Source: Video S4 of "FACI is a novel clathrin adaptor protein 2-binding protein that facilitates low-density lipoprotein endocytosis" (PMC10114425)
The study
The authors look for proteins that bind FACI, a small protein abundant in liver and small intestine, image where it sits in cultured cells, and test whether it has a role in the uptake of low-density lipoprotein (LDL) in cells and in cholesterol levels in mice.

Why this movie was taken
It compares FACI with the LDL receptor (LDLR), the receptor that takes LDL into cells. Live AML12 cells (a mouse hepatocyte line) transfected with both tagged proteins were imaged by spinning disc confocal microscopy (100x oil objective, 37 °C), to view the cell interior; no drug or cholesterol treatment is stated for this movie. Three panels show the same field: left, mRuby2-FACI (magenta); middle, EGFP-LDLR (green); right, merge, where overlap of the two colours looks white. The printed clock runs from 0 s to 86 s in the last usable frame; the interval is not given for this movie (methods: 2 to 10 s). Scale bar 10 µm.

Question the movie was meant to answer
How are FACI and LDLR distributed relative to each other inside a living cell, and how do their signals behave over time?

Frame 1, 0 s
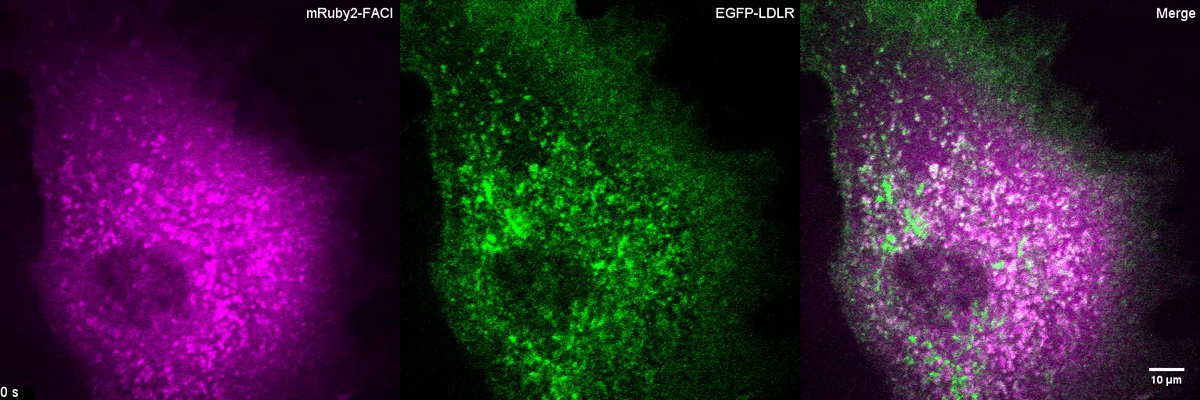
This mouse hepatocyte is sorting LDLR through its endomembranes, and the experiment asks which of those compartments also carry FACI. From other work, new LDLR passes from the ER through the Golgi to the plasma membrane, binds LDL, and gathers in clathrin-coated pits through adaptor proteins. In acidic endosomes it releases its cargo; LDL goes on to lysosomes while most receptor recycles to the surface within minutes. The tags report where each protein sits, not LDL uptake itself, and both proteins are introduced by transfection.

At the start, both proteins already occupy many small cytoplasmic puncta around a nucleus that holds none. Over 40% of LDLR puncta have a FACI punctum within about 1 µm, in the crowded cytoplasm beside the nucleus and in the sparse cytoplasm farther out. That is three to four times what chance placement predicts, so FACI and LDLR probably share endosomes, though overlap does not prove binding. The sharing is incomplete: LDLR also fills thicker, ribbon-like clusters near the nucleus with little FACI, perhaps Golgi or another part of the secretory route. LDLR also spreads as a faint, grainy signal into the thin cell margin, consistent with receptor at the surface, where FACI is weaker. FACI's diffuse haze, which also lies over the nucleus, may include cytosolic protein or out-of-focus membrane. Whether the shared puncta move as single carriers needs the later frames.

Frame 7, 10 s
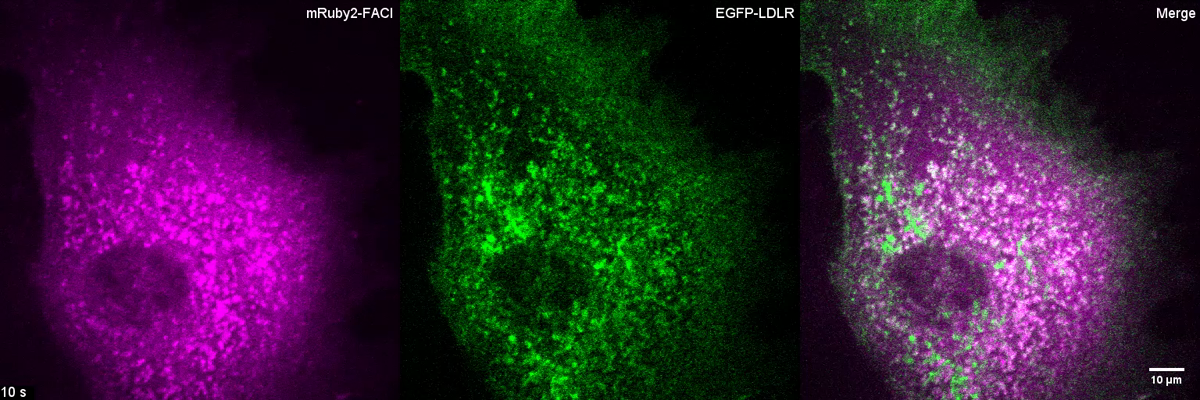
Over these ten seconds the hepatocyte keeps its overall sorting layout while small compartments shift locally. The thick LDLR clusters beside the nucleus hold their position and outline and stay poor in FACI. That fits an anchored organelle such as the Golgi better than moving carriers, though large clustered endosomes remain possible. In the dense zone beside the nucleus FACI puncta barely move, typically 0.3 µm in ten seconds.

The sparse outer cytoplasm is livelier. There, well-separated puncta can be followed, and at least two that carry both proteins creep by a little under 1 µm away from the nucleus, with the FACI and LDLR signals shifting together. This is the first sign that the two proteins ride the same membrane. In other cells, endosomes mostly move short distances, pause, and only occasionally make longer, faster runs along microtubules (PMC3167862), so most puncta here are probably in the paused state.

The zone carrying both proteins persists beside the nucleus, and neither protein shows net movement toward or away from the cell margin.

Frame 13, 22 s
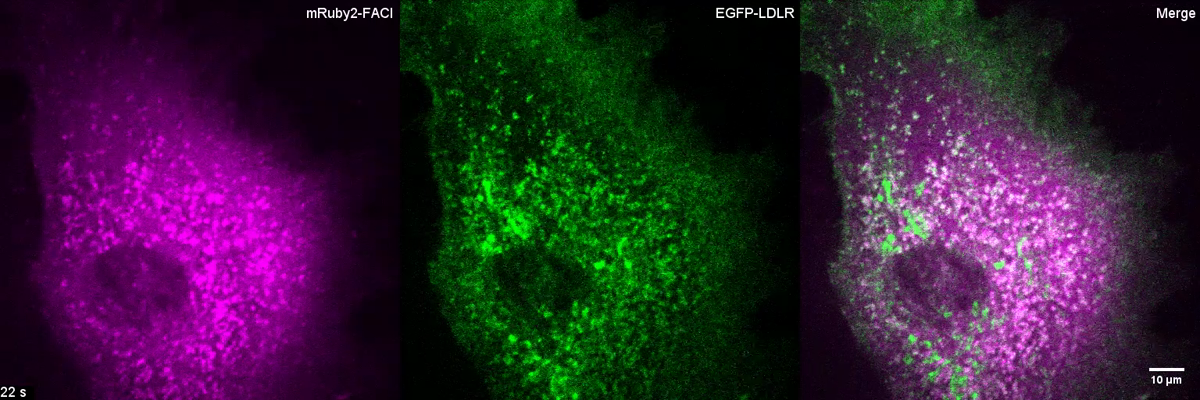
Over these twelve seconds the hepatocyte keeps its large LDLR compartments in place while a small carrier takes FACI and LDLR along together. In the sparse outer cytoplasm, a punctum holding both proteins moves about 2 µm farther from the nucleus, and its two signals stay on the same path. Shared, directed displacement is stronger evidence for a common membrane than overlap alone; it is probably an endosome on a microtubule, moving at about 0.2 µm/s on average. In the dense zone the shared puncta only jostle, and I see no fusion or budding.

The ribbon-like LDLR clusters above the nucleus, and a smaller branched one at its other side, keep their place and shape and stay poor in FACI. Such stability around the nucleus still favours Golgi, probably holding newly made receptor, though without a Golgi marker a recycling compartment remains possible. These clusters also serve as an internal control: the strongest LDLR signal gives little FACI signal, so bleed-through from LDLR cannot easily explain the shared puncta elsewhere. FACI's haze stays constant, so nothing suggests that FACI is being recruited from it.

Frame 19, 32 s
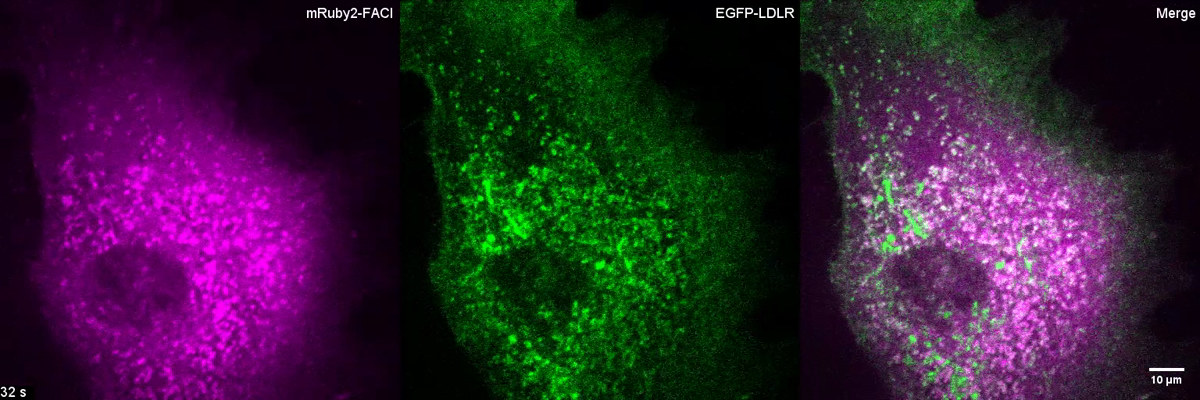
The hepatocyte's LDLR-rich, FACI-poor clusters stay anchored beside the nucleus over these ten seconds, while one shared FACI-LDLR compartment changes shape as a unit. In the thinner cytoplasm beyond the clusters, a punctum that was compact becomes a rod about 2.5 to 3 µm long, and FACI and LDLR stretch along the same axis. Both proteins therefore lie along one membrane, or along closely joined membranes, and a motor pulling on an endosome could produce such a tubule. It stays in place and sheds nothing I can see.

A fixed outline does not mean the receptor inside the anchored clusters is static, because a Golgi or recycling compartment can pass cargo through while keeping its shape. A thin LDLR strand runs from the lowest cluster along the nuclear edge and persists across the interval. It may be a membrane tubule, but I do not see it grow or pinch off a carrier.

Other sparse puncta also carry both proteins although neighbours are well separated, so crowding does not explain their overlap. FACI is fainter on them than near the nucleus, perhaps reflecting a different endosomal stage.

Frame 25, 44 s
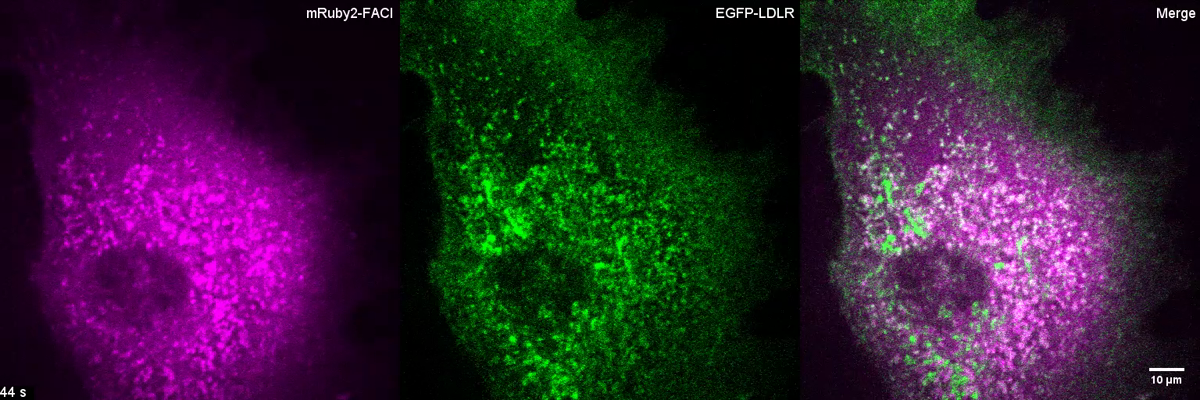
The hepatocyte now moves FACI and LDLR together on single carriers in its outer cytoplasm, which is this interval's main event. Near the cell edge, an isolated punctum with both proteins moves about 3 µm toward the nucleus from 36 to 44 s, at roughly 0.4 µm/s. Nearer the ribbons, a compact shared punctum leaves its neighbour and also begins to move toward the nucleus, and a rod-shaped shared compartment slides about 3 µm sideways without losing either signal. Such runs among mostly still neighbours fit motor-driven endosomes, although no motor or microtubule is labelled here.

The anchored LDLR membranes remodel only slightly. On the nucleus's other flank, LDLR fills a short rod and a compact body, both poor in FACI, so this receptor-rich compartment is distributed around the nucleus. The rod and a fainter segment below it look more continuous by the end, while the compact body shows a short sideways extension. They could reflect a flexing or extending tubule, as in Golgi or recycling membranes elsewhere, but a slight focus shift could also bring more of it into view. FACI does not gather on these membranes.

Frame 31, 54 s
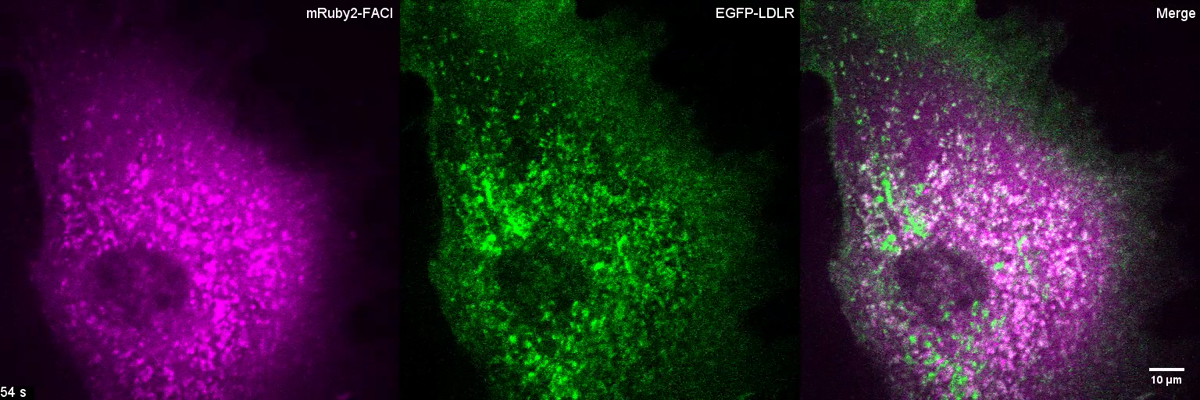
The hepatocyte keeps its anchored LDLR membranes flexing in place while a FACI-LDLR carrier continues its journey nearby. A compact shared punctum in the cytoplasm beyond the ribbons travels about 1.5 µm farther toward the nucleus by 54 s, with both signals superimposed throughout. The one near the cell edge, which had just run inward, now creeps back outward by about 1 µm. Direction changes of this kind are usual for endosomes that carry opposing motors.

On the nucleus's flank, the LDLR rod and the segment below it look joined at first, separate within a few seconds with the upper end briefly hooked, and then line up again by 52 to 54 s. This reversal suggests a tubule, or two neighbouring membranes, bending in and out of the thin optical section rather than steady growth. The compact body beside the rod and the large perinuclear clusters stay put, as expected for anchored Golgi or recycling membranes.

The shared zone beside the nucleus persists with only local jostling, and FACI does not visibly accumulate on the rod or clusters.

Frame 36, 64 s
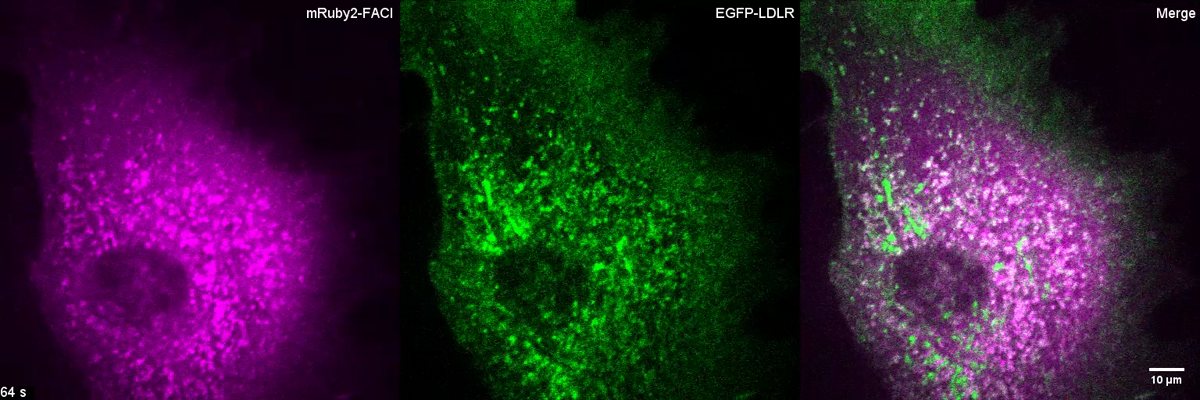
The hepatocyte gathers one shared FACI-LDLR membrane into a compact body while its anchored LDLR membranes keep flexing. In the cytoplasm beyond the ribbons, an irregular patch carrying both proteins tightens into a bright round body and shifts about 2.5 µm away from the nucleus between 58 and 64 s, with both signals peaking at the same place. A tubular endosome drawing together is a likely cause, though clustering of several small ones could look the same.

The straight LDLR ribbon above the nucleus and its neighbouring compact mass hold position. Between the ribbon and the cluster at the nuclear edge, a row of LDLR spots reads as a thinner, more continuous strand, clearest from about 60 s. A tubule may be linking these membranes, but aligned puncta or a slight focus change could look the same.

On the nucleus's other flank, the LDLR rod joins the segment below it at 56 s, appears parted at 58 s, and is joined again by 60 to 62 s. By then a faint second limb leads from the rod's lower end toward the nucleus, meeting a body that is rich in FACI. FACI's haze and its puncta keep the same contrast, so nothing indicates new recruitment.

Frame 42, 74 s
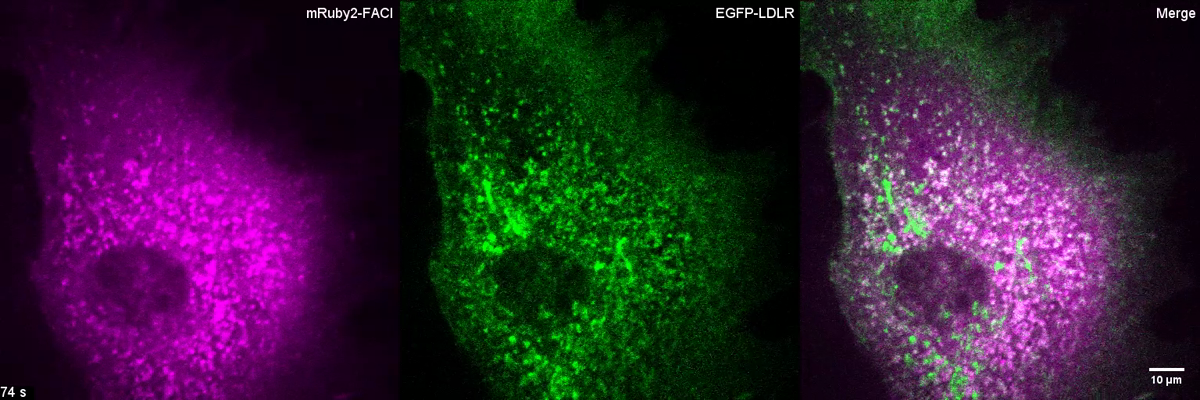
The hepatocyte now makes its fastest visible transport of shared membranes. Near the cell edge, an isolated FACI-LDLR punctum that had been nearly still runs about 4 µm away from the nucleus between 64 and 70 s, at roughly 0.7 µm/s. FACI disappears from the old position as LDLR leaves, and a faint FACI signal follows the path. Farther in, LDLR leaves a bright shared punctum at 70 s and appears to cover almost 5 µm toward the nucleus by 76 s, most of it by 74 s. Some FACI stays behind, so this may be a carrier splitting off a larger endosome. Opposite directions suggest different motors, which the movie does not label.

On the nucleus's flank, the LDLR rod and the segment below it form one bent strand, and the fainter limb toward the nucleus makes a fork, present from the start of the interval and clearest at 70 to 72 s. The rod and outer limb show no FACI enrichment, but the inner limb meets and runs along an elongated FACI-rich body. LDLR was already present on that body, so the change is probably a connection or close contact between the two membranes; a tubule entering the optical section could look the same. The clusters above the nucleus stay anchored and poor in FACI.

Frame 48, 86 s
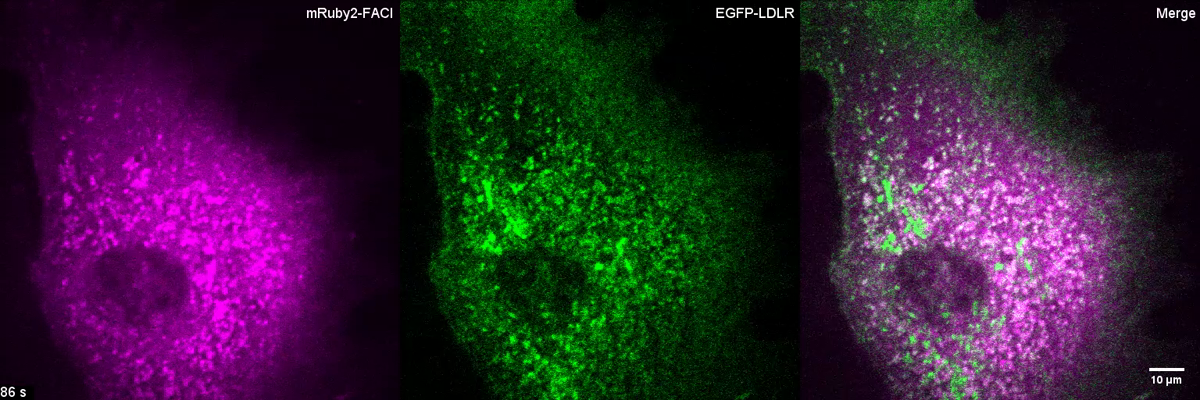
The hepatocyte ends the movie still moving FACI and LDLR together against an unchanged large-scale layout. In the outer cytoplasm, a punctum carrying both proteins that had been nearly still moves about 4 µm away from the nucleus between 78 and 84 s, at roughly 0.6 µm/s. FACI empties from the old position by 82 s and appears with LDLR at the new one by 84 s. A single compartment carrying both proteins explains this best, and outward motion would suit recycling, though its destination is not seen.

The fork on the nucleus's flank also lasts. Its upper stem and brighter outer limb stay in place through 86 s, while the fainter limb toward the nucleus varies in clarity but keeps reappearing and still runs along the FACI-rich body. The stem and outer limb show no FACI enrichment. Persistence favours branched or closely apposed tubular membranes over a passing carrier, though the resolution cannot prove that the limbs are joined.

The anchored perinuclear clusters remain poor in FACI, and the dense shared puncta only jostle. FACI and LDLR thus share a subset of compartments, probably endosomal, some of which move as units, while LDLR also occupies FACI-poor membranes, perhaps Golgi or recycling tubules. Binding and LDL uptake are not shown.

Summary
This mouse hepatocyte keeps LDLR in several membrane settings at once, and FACI shares only some of them. In other cells, LDLR cycles between the surface and endosomes while new receptor arrives through the Golgi. From 0 to 86 s, over 40% of LDLR puncta lay within about 1 µm of a FACI punctum, three times chance or more; these probably include endosomes. LDLR also filled anchored, FACI-poor ribbons and clusters around the nucleus, perhaps Golgi or recycling membranes, and gave a grainy signal in the thin margin where FACI was weak.

The large layout stayed near steady state, and puncta in the dense zone only jostled. In the sparser outer cytoplasm, isolated shared puncta moved as units: about 2 µm outward at 10–22 s, 3 µm inward at 36–44 s, and 4 µm outward at 64–70 s and again at 78–84 s, at about 0.2 to 0.7 µm/s. One shared punctum stretched into a rod at about 18–30 s, and another membrane gathered into a compact body at 58–64 s. LDLR left a shared punctum at 70 s, perhaps on a carrier. Among anchored membranes, a rod on the nucleus's flank bent at 44–62 s, a strand near the main ribbon was clearest at about 60–70 s and then faded, and a fork showed from about 60 s to 86 s.

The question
The movie answers this well for one cell. FACI and LDLR overlap on many cytoplasmic puncta, beyond what crowding predicts, but not everywhere: the perinuclear LDLR ribbons stay FACI-poor at 0, 22, 44, 64 and 86 s. Over time the overall distribution is stable, yet some shared puncta make short directed runs or change shape with both signals together, so both proteins probably ride the same membranes. Binding, compartment identity and LDL uptake are not shown, and both proteins were introduced by transfection.

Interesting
1. FACI stays off the brightest LDLR membranes. It may reach only certain endosomal membranes, or avoid secretory and recycling ones. The separation is clear; its meaning is uncertain. Live Golgi, Rab5, Rab11 and lysosome markers, with endogenously tagged proteins, would test this.

2. The fork near the nucleus brings a FACI-poor LDLR rod up to a FACI-rich body. This could be a site where LDLR passes between compartments, or only two membranes lying close together. I am moderately sure of the arrangement and unsure of any connection. Fast volumetric super-resolution imaging, with and without nocodazole, would separate branching from tubules crossing the focal plane.

3. Shared carriers run outward and inward. In hepatocytes, kinesins carry recycling endosomes with LDLR toward the surface (PMC7688313), so the outward runs could be recycling. Confidence is low without markers; Rab11 or KIF13A labelling would decide.

4. By the printed scale, the nucleus is roughly 27 µm long and puncta are 1.1 to 1.3 µm wide at half height, about twice the width of FACI and clathrin spots in the study's surface movie (TIRF). The hepatocyte could be polyploid and flattened, with enlarged or clustered endosomes; blur or a calibration error is equally possible, and would change the speeds above. Checking pixel size, DNA content and untransfected cells would decide.

